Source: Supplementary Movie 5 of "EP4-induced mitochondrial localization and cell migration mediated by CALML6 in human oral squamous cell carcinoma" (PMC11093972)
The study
The authors use cultured human oral cancer cells and mice to test what the prostaglandin E2 receptor EP4, and calcium-related signalling including the kinase CaMKK2, do in cell migration and metastasis.

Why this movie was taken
It is a time-lapse of a scratch assay on HSC-3 cells, a human oral squamous cell carcinoma line. A confluent monolayer was scratched with a 1000 µl pipette tip, washed and imaged in bright field; there is no fluorescent marker. Four panels side by side, left to right: CTRL (control); ONO-AE1-437 (EP4 agonist, used at 1 µM); STO-609 (CaMKK2 inhibitor); STO-609 plus ONO-AE1-437. The paper's scratch assay compares images at 0 and 10 h; the movie's own duration and frame interval are not stated, and no clock or scale bar is visible in the frames supplied.

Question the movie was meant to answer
How do the cells at the scratch edges behave over time in each of the four conditions, and do the conditions differ?

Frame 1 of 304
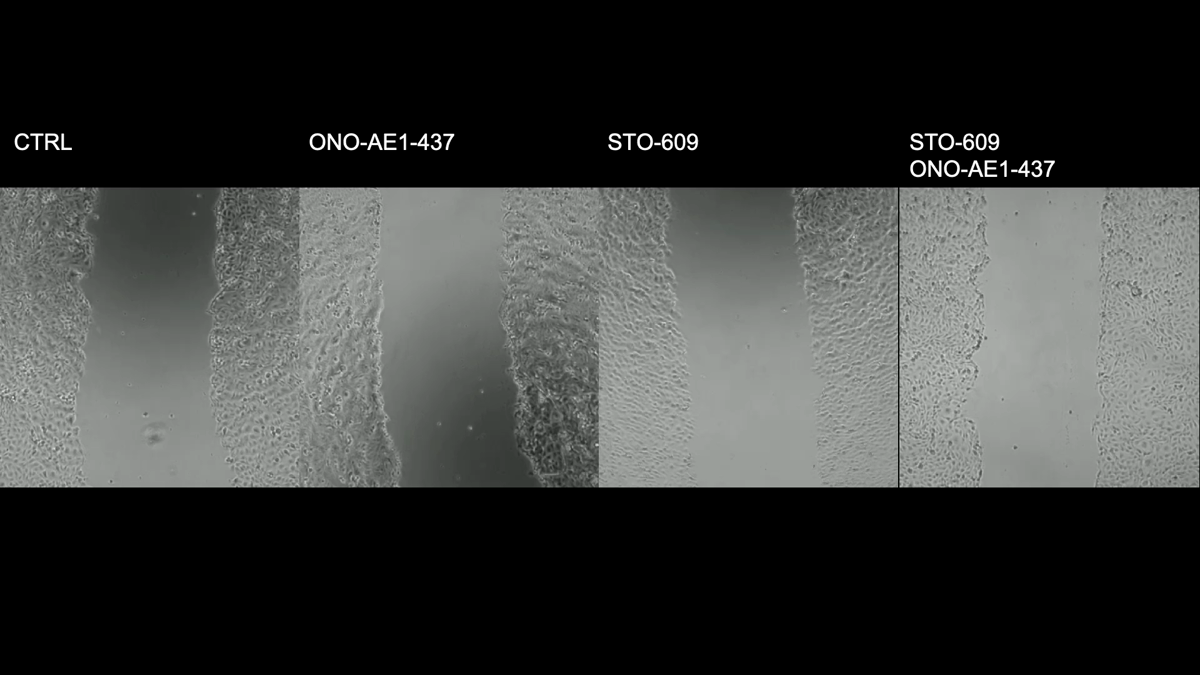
HSC-3 oral carcinoma cells form a packed epithelial sheet here, and the scratch has just given its edge cells something they lacked: free space on one side. In other epithelial sheets, such cells lose contact restraint, extend actin-driven lamellipodia, grip the substrate through new integrin adhesions and pull followers along through cell-cell junctions. Over hours, migration usually does most of the closing, with some help from division and spreading.

The experiment asks whether EP4 tunes this advance. EP4 classically couples through Gs to raise cAMP; the study also ties it to calcium signalling. CaMKK2, a kinase switched on by calcium-calmodulin, may carry part of that signal to the motility machinery. If so, the agonist ONO-AE1-437 should change edge advance, and STO-609 should blunt that change. STO-609 alone tests whether basal migration needs CaMKK2.

At this moment all four sheets look freshly wounded. Their gaps are similar in width and empty apart from a few loose specks, probably detached cells or debris. The margins are ragged but compact, and the close-up of the agonist-treated edge shows crowded cells with no obvious broad lamellipodia, although thin ones could escape this contrast. Uneven illumination makes apparent cell density unreliable to compare, so no drug effect can be read yet.

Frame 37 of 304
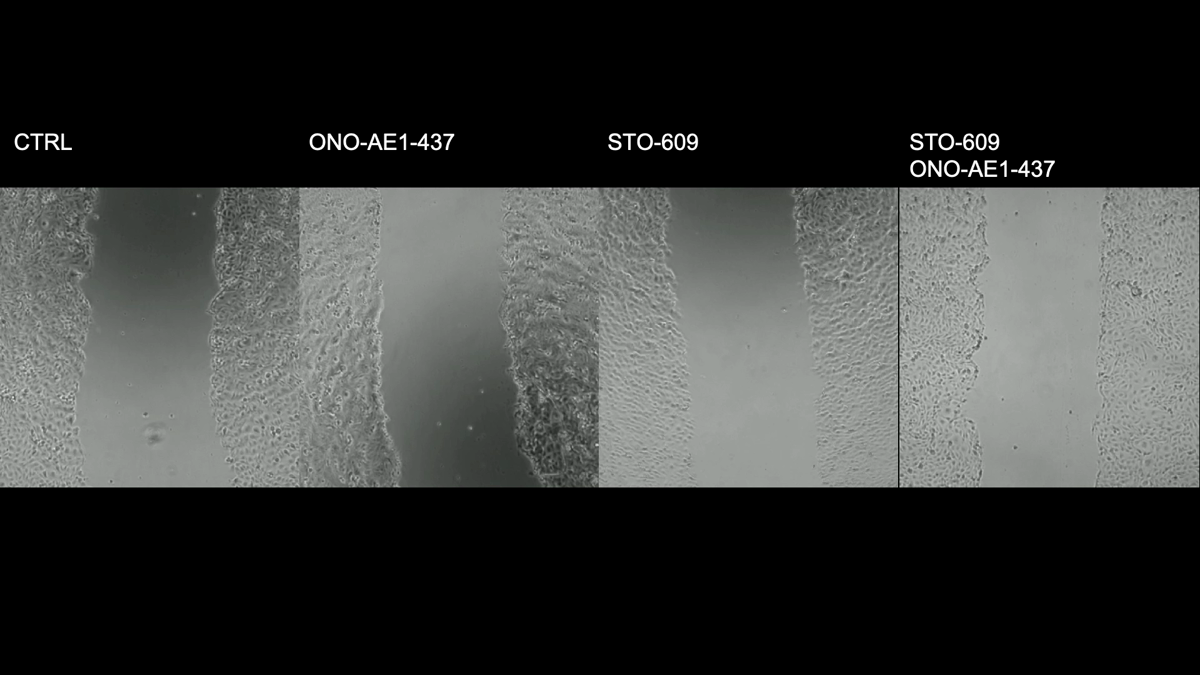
The HSC-3 sheets show no visible advance in any of the four conditions: each wound margin keeps the same outline, and beside the STO-609 edge individual cells keep the same shapes and neighbours. This stillness extends beyond the margins, because cells deep in the sheet and even the loose specks in the gaps have not shifted.

That argues against reading it as a biological lag. Edge cells do often need time after scratching to polarise and build new adhesions, but living epithelial cells normally keep ruffling and jostling even before they migrate. Probably very little culture time has passed, or the movie is holding its opening image; without a clock I cannot tell which. So the lack of movement under STO-609 is not evidence that CaMKK2 inhibition stops migration, since control and agonist-treated cells are just as still.

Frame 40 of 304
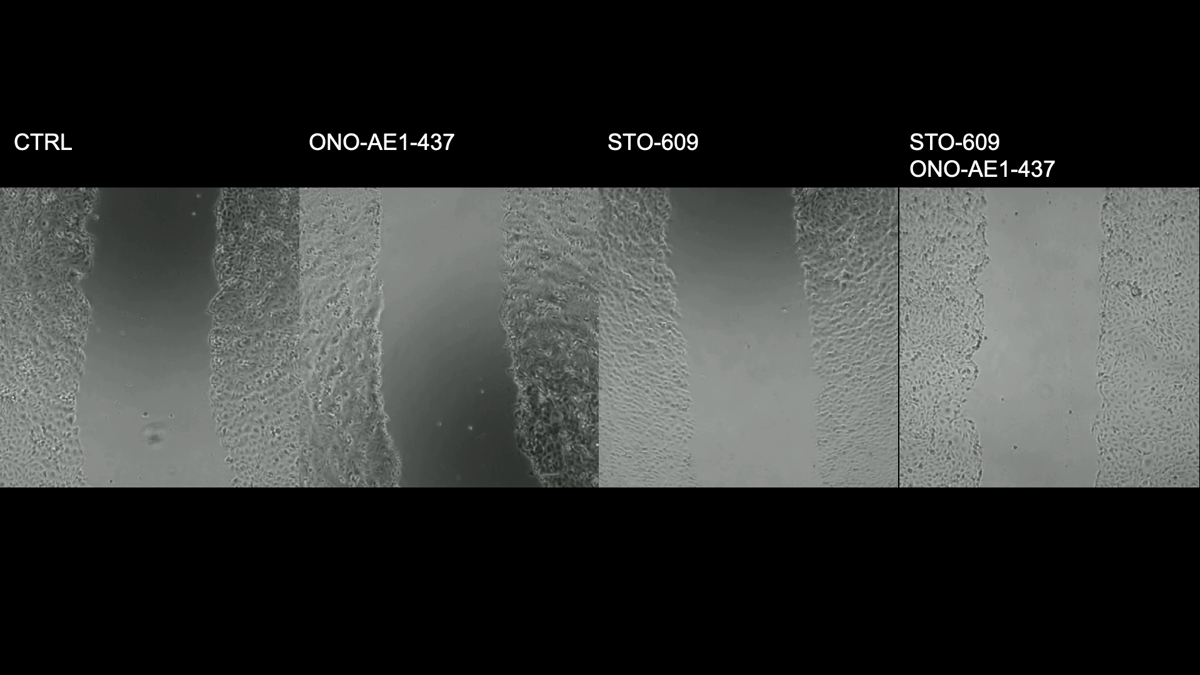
The HSC-3 sheets still show no advance in any condition. Both STO-609 margins keep their outlines, the same cells line each edge, and the small bodies in the gap have not drifted. Control, agonist and combined-treatment edges are equally unchanged. The slight darkening is equal over cells, gaps and all four conditions at once, so it is a display change and not cells spreading thin lamellipodia into the space.

This interval is only three frames and appears to show the same image again, so it adds nothing about the cells. Edge cells could be polarising or building new adhesions, but nothing here could show it. The shared stillness says nothing yet about whether EP4 activation speeds migration or CaMKK2 inhibition slows it. That will need a margin that moves, and a difference between conditions in how far it goes.

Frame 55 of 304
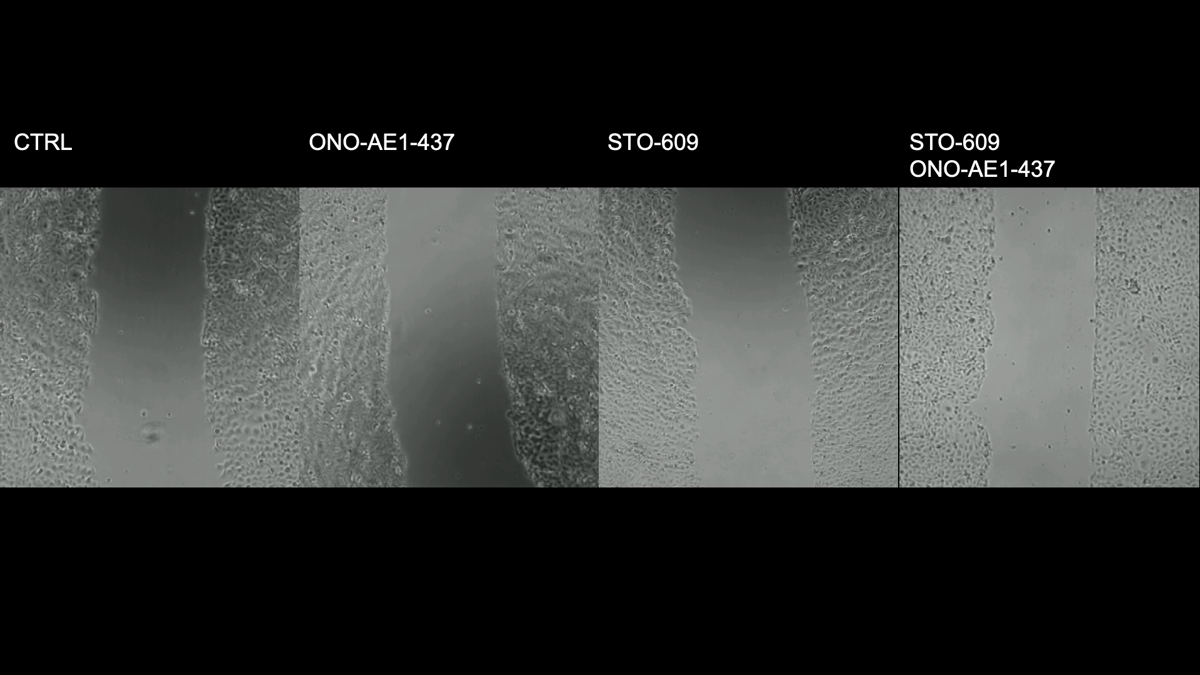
The HSC-3 sheets have begun to close their wounds in all four conditions. Both margins of each gap move inward while the loose specks in the gaps barely shift, so the cells are advancing over the substrate rather than the field drifting. The sheets move as continuous fronts without obvious single-cell escape, and notches in the control and combined-treatment margins have become shallower. Edge cells are probably extending lamellipodia and pulling followers through intact junctions, though this contrast does not resolve the protrusions. Cells behind the STO-609 edge have also rearranged, so motion reaches into the sheet.

The sudden, shared onset supports the earlier suspicion that the movie was holding its opening image.

Control, agonist and combined-treatment gaps have narrowed by similar small amounts, and the STO-609 gap perhaps slightly less. CaMKK2 inhibition therefore does not abolish migration, but differences this small cannot yet show whether it slows it or whether EP4 activation speeds it.

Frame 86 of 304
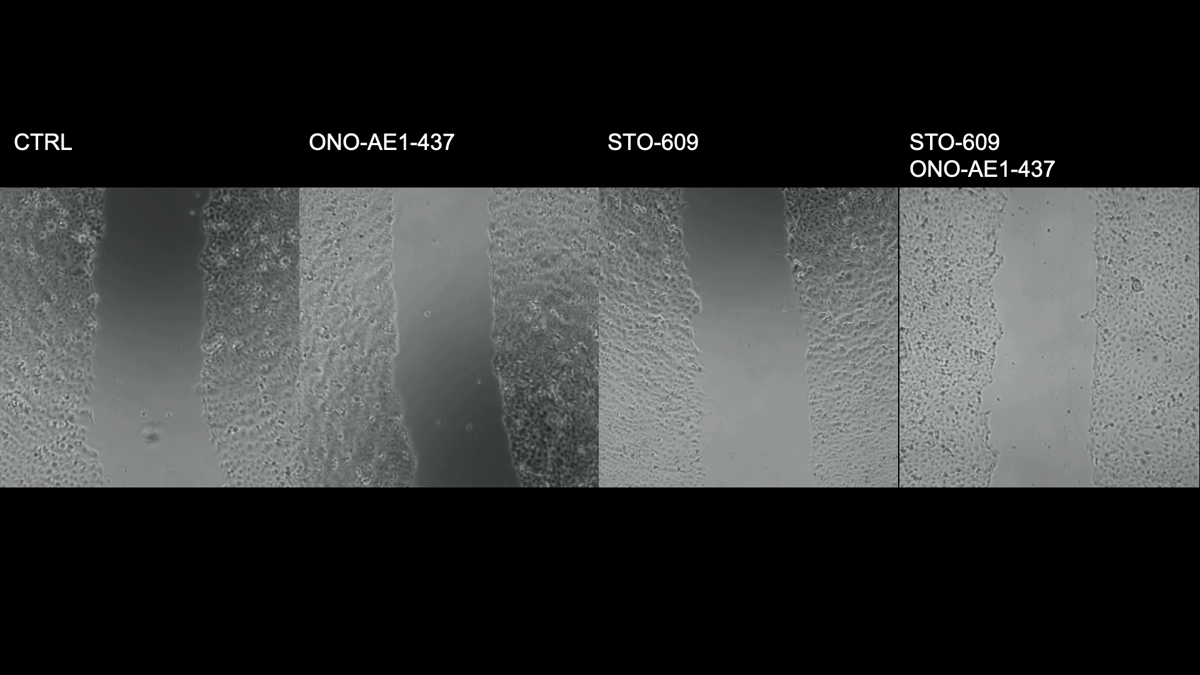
The HSC-3 sheets keep closing their wounds from both sides, and the conditions are starting to separate. The agonist-treated sheets have advanced clearly along most of both margins, narrowing the gap by roughly a seventh, while specks in that gap stay nearly still. Their edge has become smoother as small indentations filled in, and cells behind it have changed position, so the sheet probably moves as a mechanically coupled front, with junctions transmitting pull from leading cells.

Control sheets gain least, only a few percent of their gap. Combined-treatment sheets gain slightly more, almost all on one margin through lobes and a filling notch; the facing margin stays put apart from one cell reaching out of it. EP4 activation may thus be speeding migration through a step that STO-609 blocks, but this is one field per condition and the differences remain small.

STO-609 alone narrows its gap by about a tenth, more than control, which weakens my earlier hint that it lagged. Basal migration therefore probably needs little CaMKK2 activity, assuming the inhibitor is effective here.

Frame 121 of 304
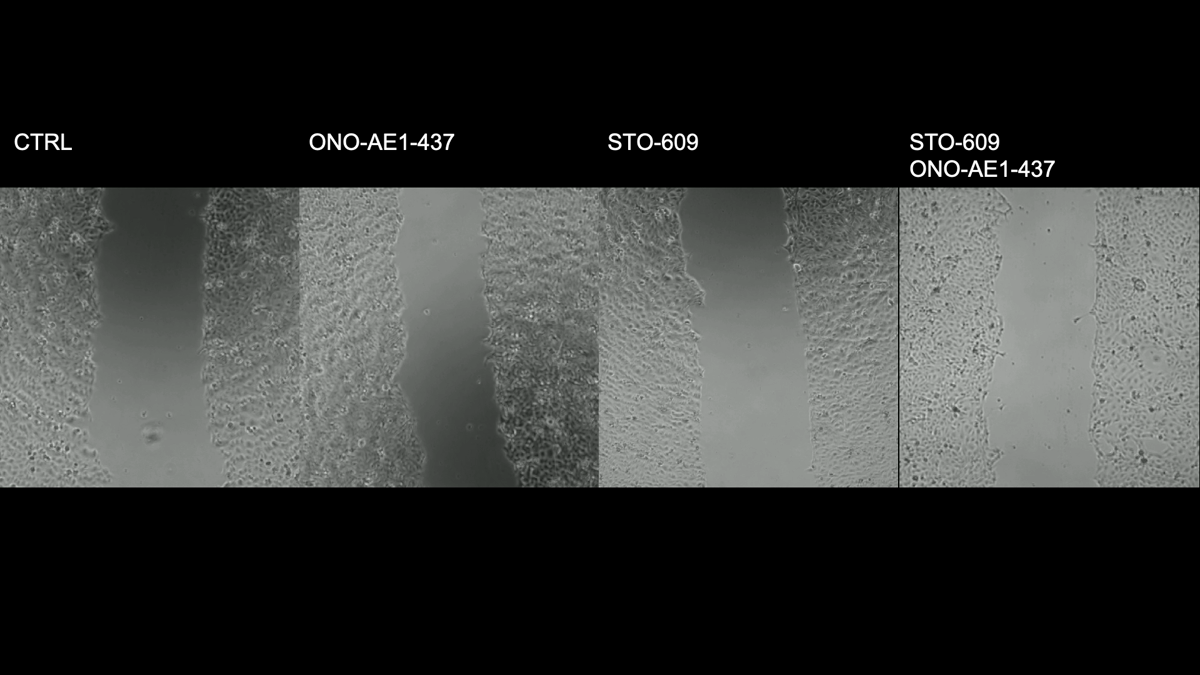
The agonist-treated HSC-3 sheets pull ahead because the other three nearly pause. With EP4 stimulated, both margins advance past nearly stationary specks, and the gap narrows by roughly a further seventh. One previously smooth margin first pushes out a rounded lobe, which then becomes ragged with short projections as neighbouring stretches catch up. The edge cells there are probably acting as local leaders, gripping the substrate and drawing attached followers forward. The cells behind them also rearrange, and no cell clearly breaks away from that front.

Control, STO-609 and combined-treatment gaps each change by only a percent or two. Control margins add a small lobe, STO-609 cells remodel an existing bulge, and one combined-treatment cell stretches into the gap on a thin thread. The first advance may have been partly spreading into free space after wounding, which EP4 turns into sustained migration. The combination's pause fits a need for CaMKK2, but the control pauses too, and STO-609 may have off-target effects.

The cells change in steps, with identical images between them, so each time point is held for several frames; the earlier “sudden onset” says nothing about synchronised activation.

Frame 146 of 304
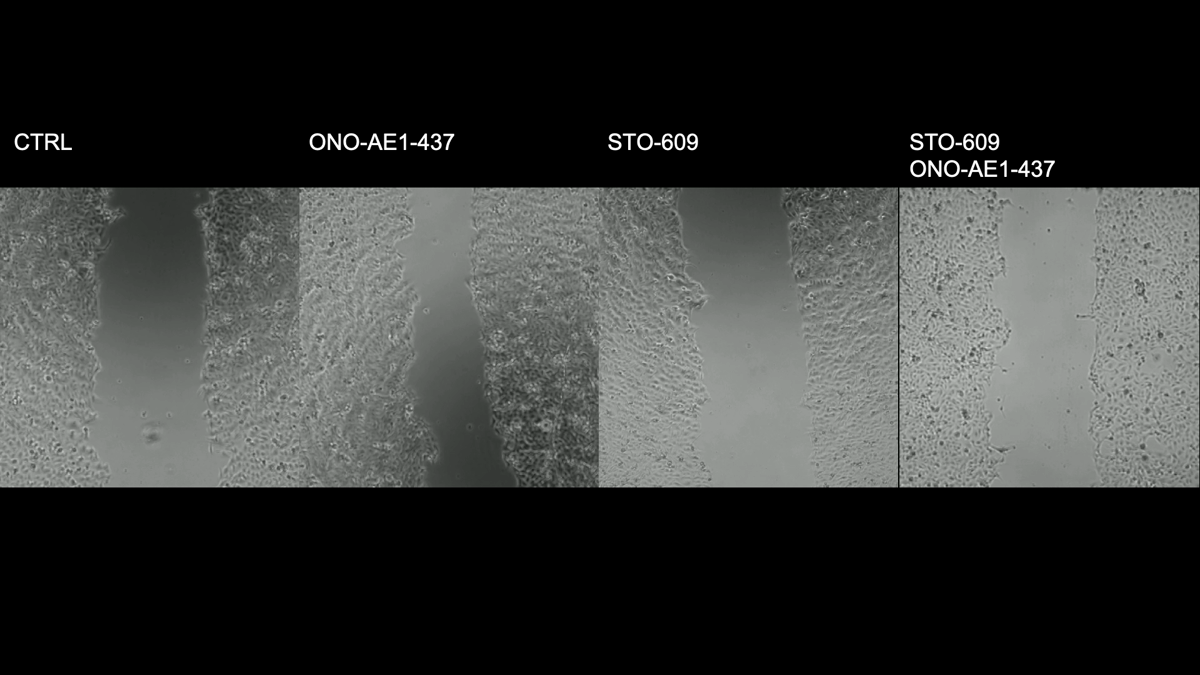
The agonist-treated HSC-3 sheets keep closing, while the other sheets mostly reshape their edges. With EP4 stimulated, both margins advance and the upper gap narrows by roughly another quarter, bringing one margin close to a speck that has stayed in place.

Control cells are active but gain only about a twentieth. The earlier lobe sharpens into a pointed projection, a small lobe grows on the facing margin and a slender process appears below the first. STO-609 cells likewise remodel their existing bulge with no measurable net advance. Combined-treatment cells enlarge a lobe and gain about as little as control. Their outstretched cell briefly loses its visible link to the margin and then shows it again, and a few elongated cells lie just ahead of the facing edge, so junctions there are probably loosening for individual cells.

The inhibitor therefore leaves protrusion intact. EP4 signalling probably helps edge cells turn protrusions into sustained, coordinated traction, and the weak combined response fits a need for CaMKK2 there. Faster protrusion or weaker cell-cell restraint could also explain the agonist effect.

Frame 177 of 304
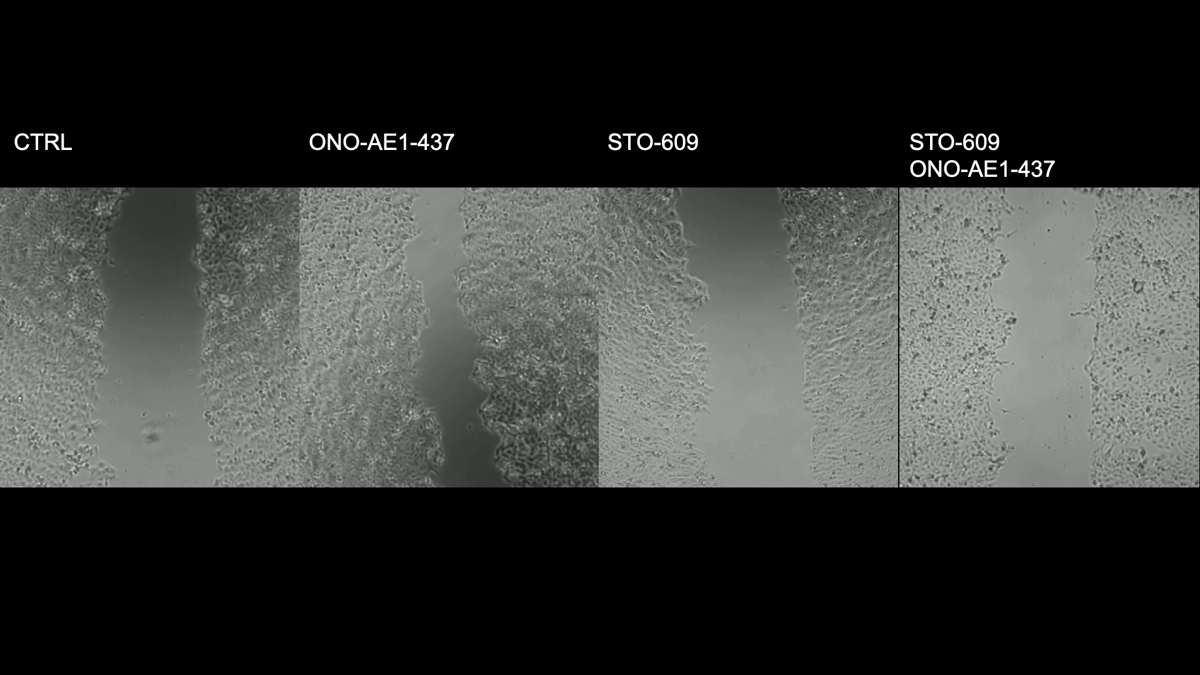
The agonist-treated HSC-3 sheets keep the lead, and their advance is becoming less even. The gap narrows by roughly a fifth to two-fifths depending on position. One margin reaches the speck that marked its approach, while the facing edge, smooth before, breaks into rounded lobes separated by notches. Several edge groups are probably pulling harder than their neighbours, as leader-cell fingers do in other epithelia. The lobes stay continuous with the sheet, so junctions still seem to hold, and rearrangement behind them suggests that followers are moving too.

Control margins now also advance on both sides, closing about 7% of their gap, so basal migration has resumed at a slower pace. Combined-treatment cells extend lobes and thin projections, and both their margins advance by a similar small amount. STO-609 cells gain slightly less, which softens my earlier inference that basal migration needs little CaMKK2. The combination therefore moves like control and unlike the agonist-treated sheet. This still fits EP4-driven advance needing CaMKK2, and a general arrest by STO-609 does not explain it, since cells exposed to the inhibitor keep pace with control.

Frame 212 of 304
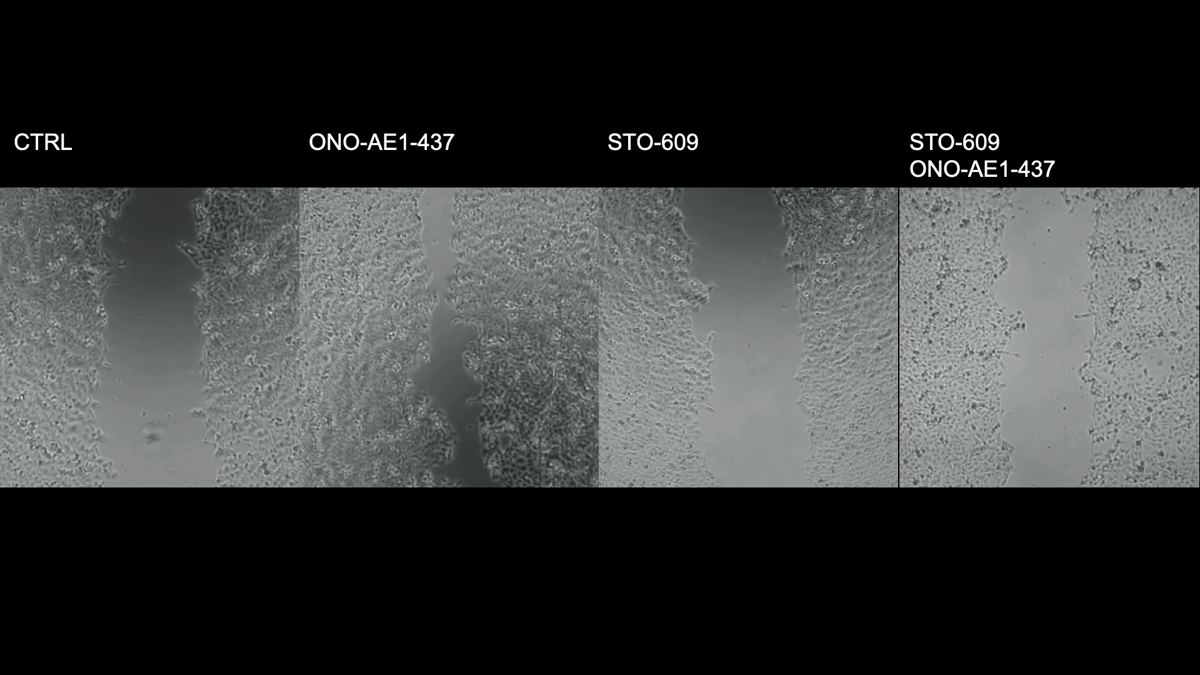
The agonist-treated HSC-3 sheets are now close to meeting. At the narrowest point the gap shrinks to roughly a third, though the margins do not yet touch, and a wider pocket below closes by about a quarter. On one margin, neighbouring lobes merge around a notch, and a small cell-free hole remains behind the straightened front. The edge cells probably bridged the notch and enclosed bare substrate, as expected of cells that stay joined while advancing unevenly; local tearing is less likely. Later, two slender hooked projections reach out from that margin, still attached to it, so leading cells are probably elongating without escaping.

Control cells send out sharper projections from both margins and close about 7% of their gap. Combined-treatment cells, with similar thin processes, close about as much. STO-609 cells creep forward slightly less, on both margins, so basal migration is not blocked. Many projections with modest closure show that protrusion alone does not predict sheet advance. The agonist's extra advance is still missing when STO-609 is present, which fits CaMKK2-dependent EP4 enhancement, in this single field per condition.

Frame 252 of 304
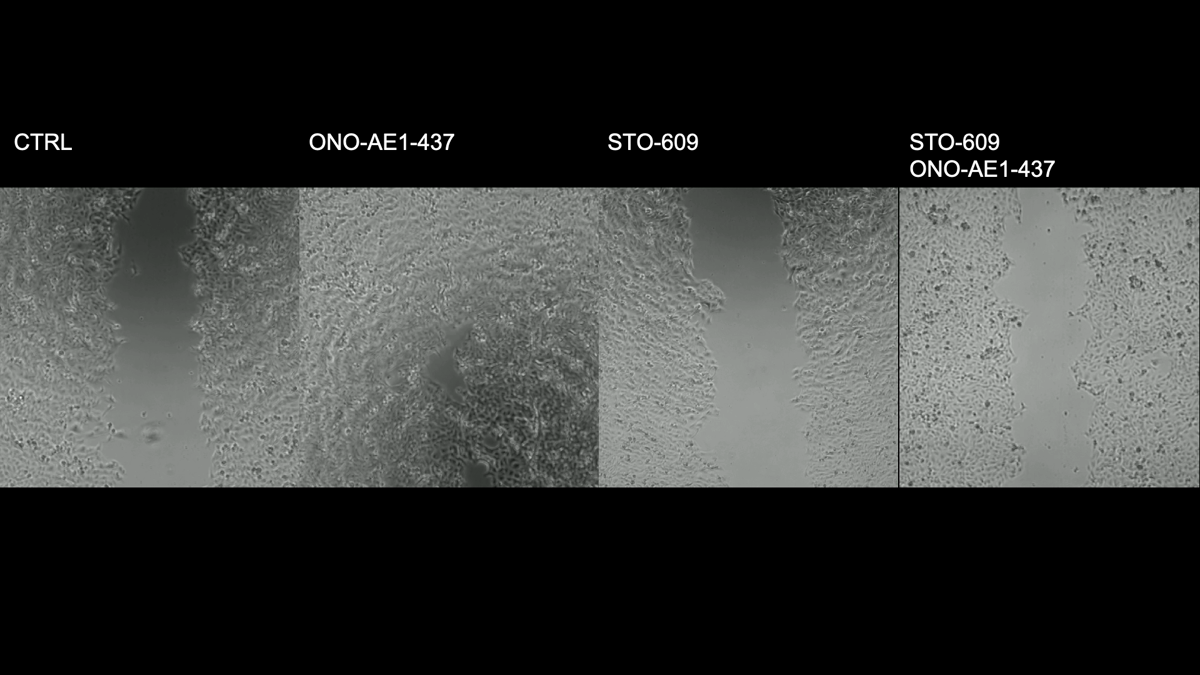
The agonist-treated HSC-3 sheets go from advancing to fusing. Opposing edge cells meet first at the narrow neck, the upper gap then seals, and a second contact forms lower down, leaving one shrinking pocket and a remnant at the field's edge. Contacting cells do not visibly retract or overlap, so they probably build new cadherin junctions and stop crawling there. Crawling could close the pocket, perhaps helped by an actin purse-string.

The small hole behind one margin travels forward with its neighbours, so follower cells really are moving with the front. It enlarges before shrinking, so tension probably pulled the sheet open locally; my earlier dismissal of tearing was too firm.

Control margins also speed up, narrowing their gap by roughly a seventh, and a slender cell now lies free in that gap, probably detached from the nearby edge. Combined-treatment sheets close by the same fraction, and STO-609 sheets by about a tenth. The combination therefore moves at control pace: the agonist's gain is lost, as CaMKK2-dependent EP4 enhancement predicts, but migration is not pushed below control. STO-609 alone may slow basal migration slightly.

